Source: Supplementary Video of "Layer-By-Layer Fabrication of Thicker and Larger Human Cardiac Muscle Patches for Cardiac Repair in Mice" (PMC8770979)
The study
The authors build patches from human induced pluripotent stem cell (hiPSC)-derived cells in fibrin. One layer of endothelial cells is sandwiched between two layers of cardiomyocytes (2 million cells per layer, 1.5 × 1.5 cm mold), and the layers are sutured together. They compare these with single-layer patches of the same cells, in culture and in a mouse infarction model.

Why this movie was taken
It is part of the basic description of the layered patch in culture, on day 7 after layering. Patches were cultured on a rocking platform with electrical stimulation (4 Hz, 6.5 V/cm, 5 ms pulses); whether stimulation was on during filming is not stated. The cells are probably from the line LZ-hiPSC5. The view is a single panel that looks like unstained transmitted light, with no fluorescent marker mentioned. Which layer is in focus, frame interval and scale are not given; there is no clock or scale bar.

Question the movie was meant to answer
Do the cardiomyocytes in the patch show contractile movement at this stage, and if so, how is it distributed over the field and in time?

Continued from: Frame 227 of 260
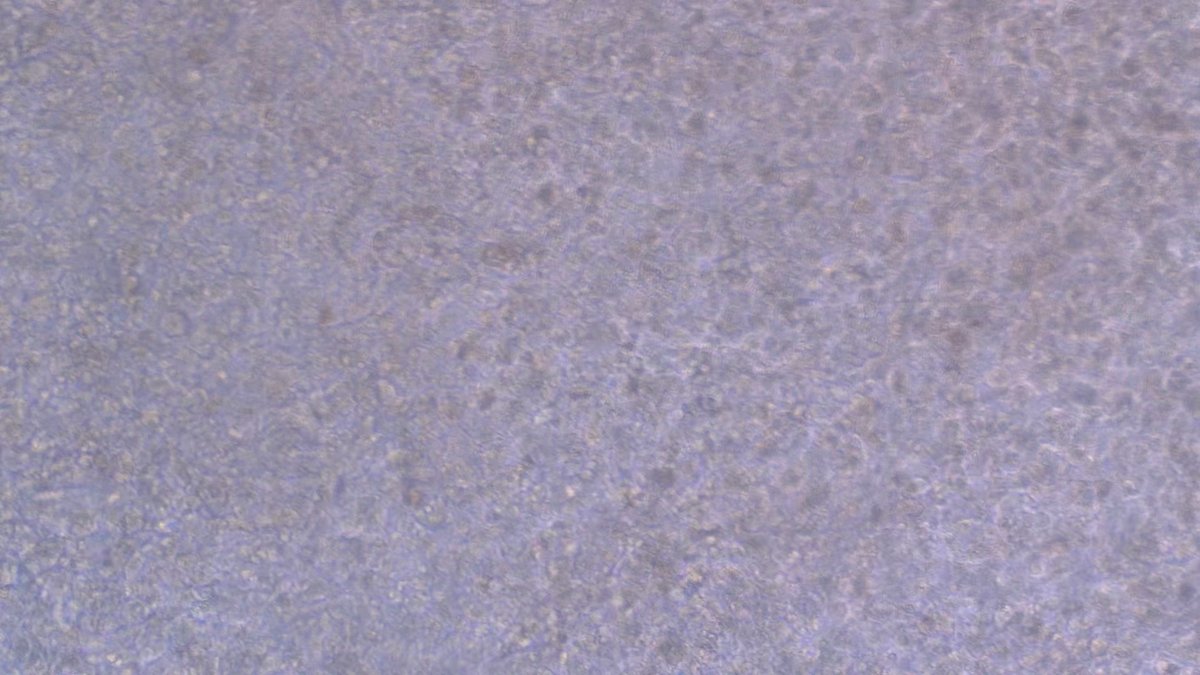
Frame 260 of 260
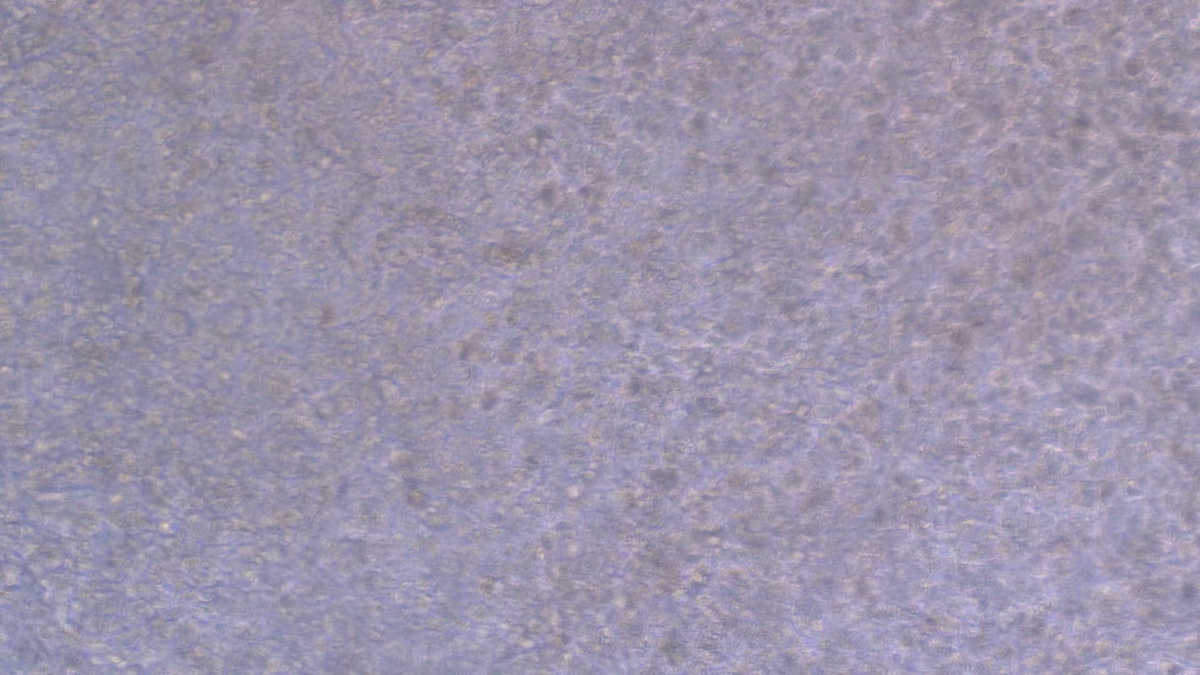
The tissue is still cycling as the movie ends, and its last frame catches the cells in motion rather than at rest. Near the dark-cell-rich side the cells streak level because they are in mid-stroke: they have just turned at the opposite end of the loop and are heading back toward this side, with the pigmented clusters and dark cells near the middle of their long axis and at the part of the loop nearest the stranded edge. All shift by a similar amount with their neighbours unchanged, and the loop is as large as it was in earlier cycles, so the tissue shows no fatigue.

If cardiomyocytes drive the motion, repeated calcium release and clearance is probably pulling a well-joined sheet, whose fibrin and junctions spring back each time without visible damage. The movie shows sustained, field-wide, rhythmic movement, consistent with beating. It does not show local shortening or an origin, and the smooth delay from edge to edge may belong to the camera, so it cannot by itself separate coupled contraction from pacing of many cells, towing from elsewhere or vibration; a calcium signal or a stimulation-off recording would.

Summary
The patch behaves as a dense, mechanically continuous tissue that moves rhythmically. In frame 1, closely packed cells lie at several depths in fibrin. By frame 4 they have shifted together by a small fraction of a cell width; at frame 5 they slow and turn without stopping; by frame 7 they have come most of the way back. This cycle then repeats about 41 times over 260 frames, every 6.26 frames, with no missed beat, fading or accumulated timing drift. The cells trace a flat elliptical loop, about half as wide as long, always in the same sense.

Dark cells and pigmented clusters keep their neighbours through frames 95, 140, 183 and 260, so the tissue shows no visible slip or tearing. If cardiomyocytes drive this, each calcium rise lets myosin pull on actin, junctions and fibrin spread the force to neighbours, including endothelium, and stored elastic tension returns the sheet as calcium is cleared. Those molecular steps are known from other work; here only the motion is visible.

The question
The movie answers partly. The patch moves repeatedly and reversibly, as beating cardiomyocytes could make it: frames 1, 4, 5 and 7 show displacement, turn and return, and the cycle continues to frame 260. In space, the dark-cell-rich side and the far side swing together by nearly the same amount. The edge with the stranded corner lags the opposite edge by about one seventh of a cycle. This smooth gradient could be spreading excitation, but a camera reading line by line would give the same pattern, and the delay matches about one recorded-frame time. No separate beating islands or origin are resolved.

Active contraction within this field is not proven, because no cells visibly shorten against their neighbours. Repeated shortening of about 2% within a patch roughly ten cells wide would have stood out; 0.5% would not. Towing from elsewhere, field pacing, re-entry and vibration remain possible.

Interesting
First, the rhythm is very steady. At 25 frames per second it is 4.0 Hz, which could mean that the cells follow the culture pacing one-to-one. Spontaneous hiPSC-cardiomyocyte clusters in one study ran at 0.8–1.9 Hz and varied by about 3% (PMC6773847), while re-entrant waves in hiPSC-cardiomyocyte rings sustain 2–4 Hz without pacing (PMC7070090). The regularity is well supported; its cause and the true rate are not, and about every fifth frame step seems to skip a recorded frame. Recording the true frame rate with stimulation on, off and at other rates would test this, with a fixed or blebbistatin-treated patch as the vibration control.

Second, the cells move out and back in similar times along different sides of a smooth ellipse, with no diastolic rest. The loop is well supported. Very fast beating with regions contracting out of step could do this, but a dish vibrating on two axes is an equally simple explanation. High-speed tracking with calcium imaging and a whole-frame shutter would separate them.

Third, apart from the edge-to-edge delay, the sideways component of the loop grows by about half from one edge to the other, equal to a stretch of only about 0.1%. That might be true strain, with stronger contraction elsewhere towing this region, or a viewing effect; confidence is low. Strain mapping across the whole patch, including its sutures, with labelled cardiomyocytes and endothelium would locate the active cells.

